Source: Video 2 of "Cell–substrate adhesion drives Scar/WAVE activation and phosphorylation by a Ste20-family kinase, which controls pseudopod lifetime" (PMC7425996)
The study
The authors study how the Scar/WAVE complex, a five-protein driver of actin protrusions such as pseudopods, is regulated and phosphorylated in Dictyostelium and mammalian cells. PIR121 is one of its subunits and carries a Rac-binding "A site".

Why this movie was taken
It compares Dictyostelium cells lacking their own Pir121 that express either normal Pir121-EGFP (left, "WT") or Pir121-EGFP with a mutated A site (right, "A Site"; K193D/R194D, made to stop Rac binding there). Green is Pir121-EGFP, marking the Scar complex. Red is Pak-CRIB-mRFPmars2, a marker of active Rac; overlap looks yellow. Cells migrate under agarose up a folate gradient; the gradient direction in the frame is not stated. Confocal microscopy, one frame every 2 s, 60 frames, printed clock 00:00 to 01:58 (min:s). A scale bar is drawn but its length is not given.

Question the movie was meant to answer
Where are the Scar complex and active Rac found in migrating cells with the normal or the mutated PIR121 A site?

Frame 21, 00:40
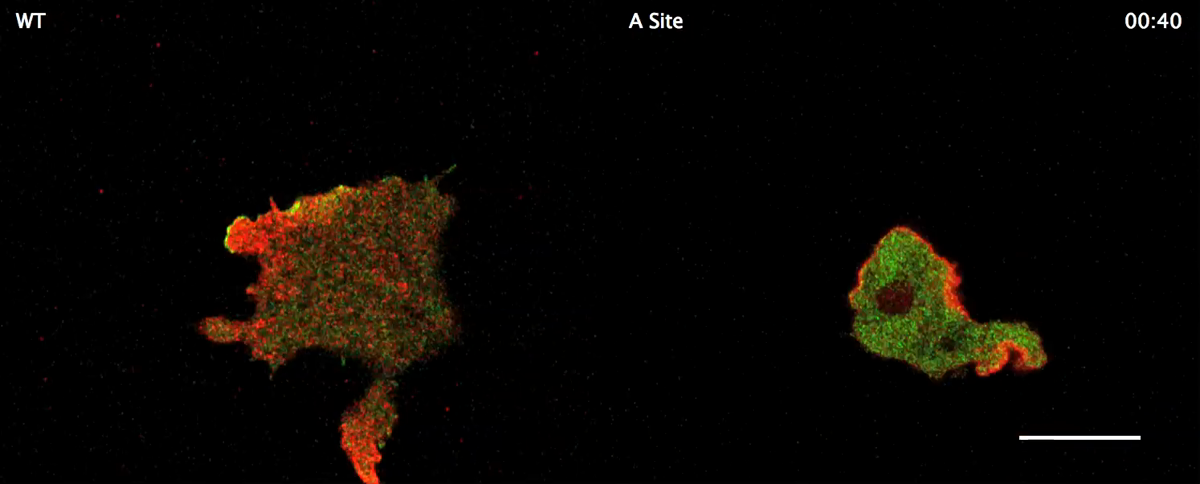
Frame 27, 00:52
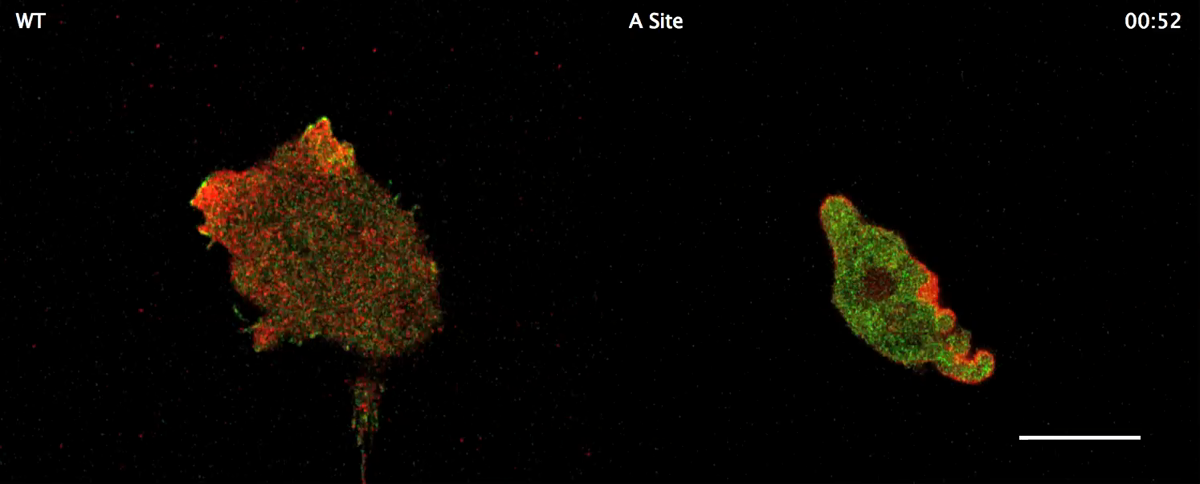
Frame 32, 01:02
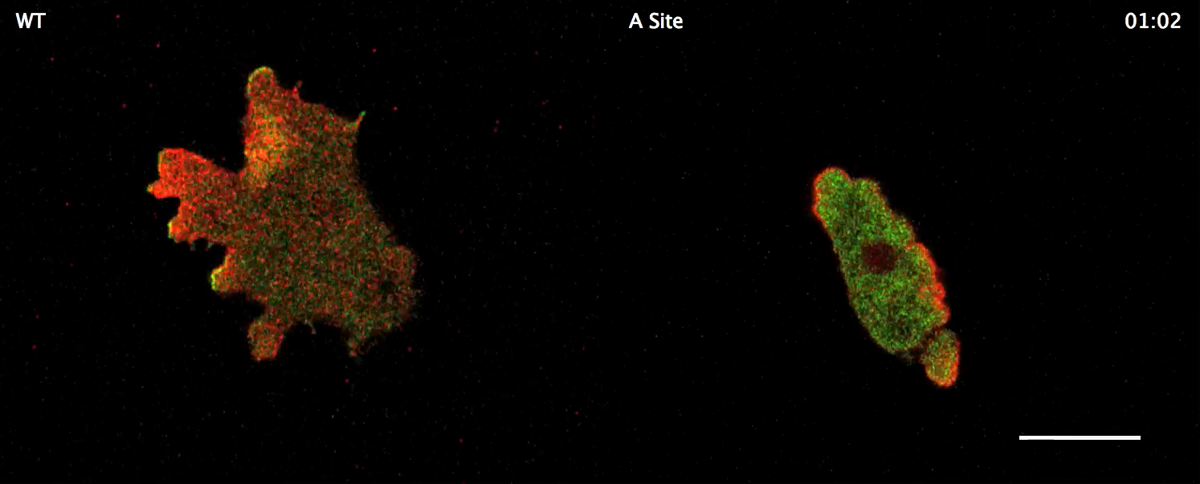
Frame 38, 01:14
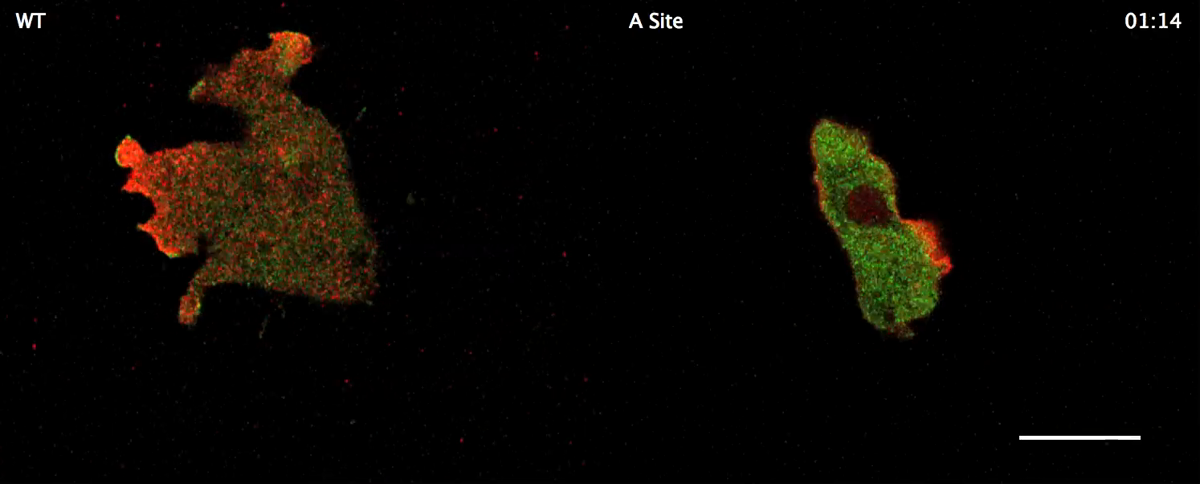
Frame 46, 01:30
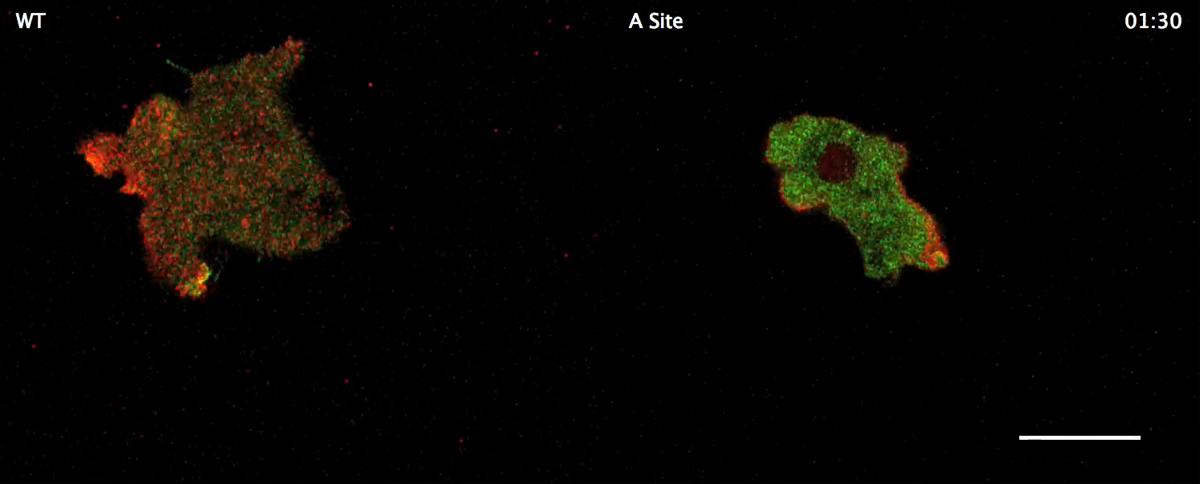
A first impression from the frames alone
Multifocal Scar/Rac patches across the cell body within about 4 s, perhaps too fast for one actin wave. Seen: both markers brighten at the base of the upper pseudopod at 01:02 and spread toward the side lobe at 01:04. At 01:06 there are about four separate patches, the farthest near the rear flank, and by 01:10 they are gone. The farthest patch lies roughly one scale-bar length from the first. Known: basal actin waves in Dictyostelium usually take tens of seconds to minutes to travel several micrometres. Inference: if the bar is around 10 µm, one wave front cannot easily explain this. Near-simultaneous firing at several basal sites, a fast upstream trigger such as an excitable signal or calcium, or brief changes in membrane contact or height fit better. The patches carry Pir121 as well as CRIB, so Scar may be recruited away from any pseudopod edge.

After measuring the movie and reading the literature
Brief Scar and Rac spots beneath one cell
In one crawling cell, in one event, Scar complex and active Rac markers brightened together at the base of a pseudopod and, within 4 s, in four separate patches, of which one, about 9 µm away, was a clearly separate new site; the cause was not tested.

No test here can prove the cause: there is no volume, membrane or actin marker, and this is one event in one cell.

The pixels do support the observation. In the WT cell both markers brighten at the base of the upper pseudopod at frames 31-32, reach the side lobe at frame 33, stand as four patches at frame 34, and are gone from green by frame 36. In frame 34 green is 2.0-2.5 times the cell median. Pixel-permuted interiors gave no detections in 60 frames, and control spots stayed flat. Two patches lie about 4.5 µm inside the outline, if the bar is about 10 µm, as Fig 2I suggests.

"Multifocal" must be narrowed. Side lobe and probably upper centre continue the spread seen at frame 33. The left-mid patch lies where one fired at frames 28-31. Only the rear-flank patch, 1 of 4, is clearly a separate new site: green 41, 44, 90, 84, 49 in frames 32-36, with no visible approach. A single front would need about 4.5 µm/s without a trail, so one slow wave does not fit, though 2 s sampling leaves fast travel possible.

A shared fast trigger is not needed. Interior patches are found in 24 of 60 frames, and three onsets in one frame is not unusual over 40 frames (P 0.13-0.23), even counting the doubtful ones.

The main rival, height or contact change, stays open. Both markers rise by similar factors at all six spots, four of six peak in the same frame, and the ratio maps do not single out the patches. Against it, the rise is local and the rear-flank patch changes its green-to-red balance as it fades. Neither marker reliably leads, and no 8-10 s rhythm appears in the autocorrelation.

Interior Scar arcs and rings appear by eye in 2 of 5 other movies (S5, S8), most clearly in ScarS8A cells; S11 gave none, S6 was not checked. The two-marker event is not testable there. The A-site cell is at another focal plane.

The paper describes Scar in short bursts at pseudopods and its rebuttal calls them short-lived patches; no passage or panel read shows interior ones. The nearest known work is PMC4758609, basal SCAR foci with a period near 10 s, then PMC5154761, SCAR round active Rac patches. What is left as new is the paired Scar and Rac signal at interior sites, once. Best reading: local firing on the ventral cortex, about 60%.

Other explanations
1) Height, membrane-contact or focus change with no recruitment: about 20%. For: green and red fold changes are similar at all six spots (A 2.01/1.80, B 1.75/1.63, C 1.39/1.36, D 2.06/2.06, E 1.65/1.49, E2 1.75/1.48), with the peak in the same frame at 4 of 6 and red one frame later at 2 of 6; the ratio maps do not pick the patches out by eye; focus changes elsewhere in the movie. Against: the rise is local, begins in a pseudopod, and at D the green/red values go 90/110, 84/150, 49/107 in frames 34-36, not one shared factor. This rival is open.
2) One travelling front for the whole event: about 5%. A to B fits (53 px in 2 s, about 2.2 µm/s apparent); D would need about 4.5 µm/s with no trail. 2 s sampling cannot exclude it.
3) A fast shared trigger (calcium, excitable signal, tension): about 6%. Frame 34 is not unusual once 40 frames are searched (P 0.13-0.23), and that test counted C, D and E as three onsets; taking C as continuation makes it weaker still.
4) Small ventral cups or SCAR rings round signalling patches: about 5%. Rings occur in S5 and S8; the present patches look filled, apart from the small dip at D.
Noise, saturation and splicing: rejected.

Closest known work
PMC4758609 (opened by keyword), nearest: oscillating SCAR/WAVE and actin foci on the basal surface round the cell periphery, mean period about 10 s, HSPC300 leading LimE by about 2 s, weakly coupled in wild type, synchronised over the cell after acute Gβ sequestration. Same: short-lived local SCAR foci at several sites on a similar timescale. Differs: no paired Scar and Pak-CRIB imaging in the passages read; ours lie partly 4-5 µm inside the outline, under agarose, unperturbed. Left as new: the paired signal at interior sites, in one event.
PMC5154761 (opened by keyword): active Rac coincides with PIP3/Ras patches, with a SCAR ring at their edge, on basal waves too. Differs: SCAR is absent from the patch centre there; ours look filled at this resolution.
PMC7425996 (source, opened by keyword): Scar bursts at pseudopods.
PMC2851664, PMC3991602 (search results only): ventral actin waves.

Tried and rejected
Scar leading Rac: red-after-green correlation is higher in frames 27-40 (0.32 v 0.21) and 22-46 (0.30 v 0.17) but reversed in frames 8-22 (0.12 v 0.29). Centroids over nine foci: 7 of 9 positive, but mean -0.08 s, SD 1.05 s (E30 -1.20 s, P16 -2.44 s). Not claimed.
Regular oscillation: interior autocorrelation is near zero or below by lag 2-3 in two of three windows, with no return peak at lags 4-5 in any. Refiring rests on two sites only.
Synchrony beyond chance: P 0.004-0.007 for that frame, 0.13-0.23 over 40 frames; onsets were counted by hand.
Independence of all four patches: rejected for B, doubtful for C and E.
A-site cell as negative control: rejected for focal plane.
S5 detector: 2 hits in its permutation control, so small S5 hits are not used; only forms seen by eye are.
S6 hits: not viewed, not used.

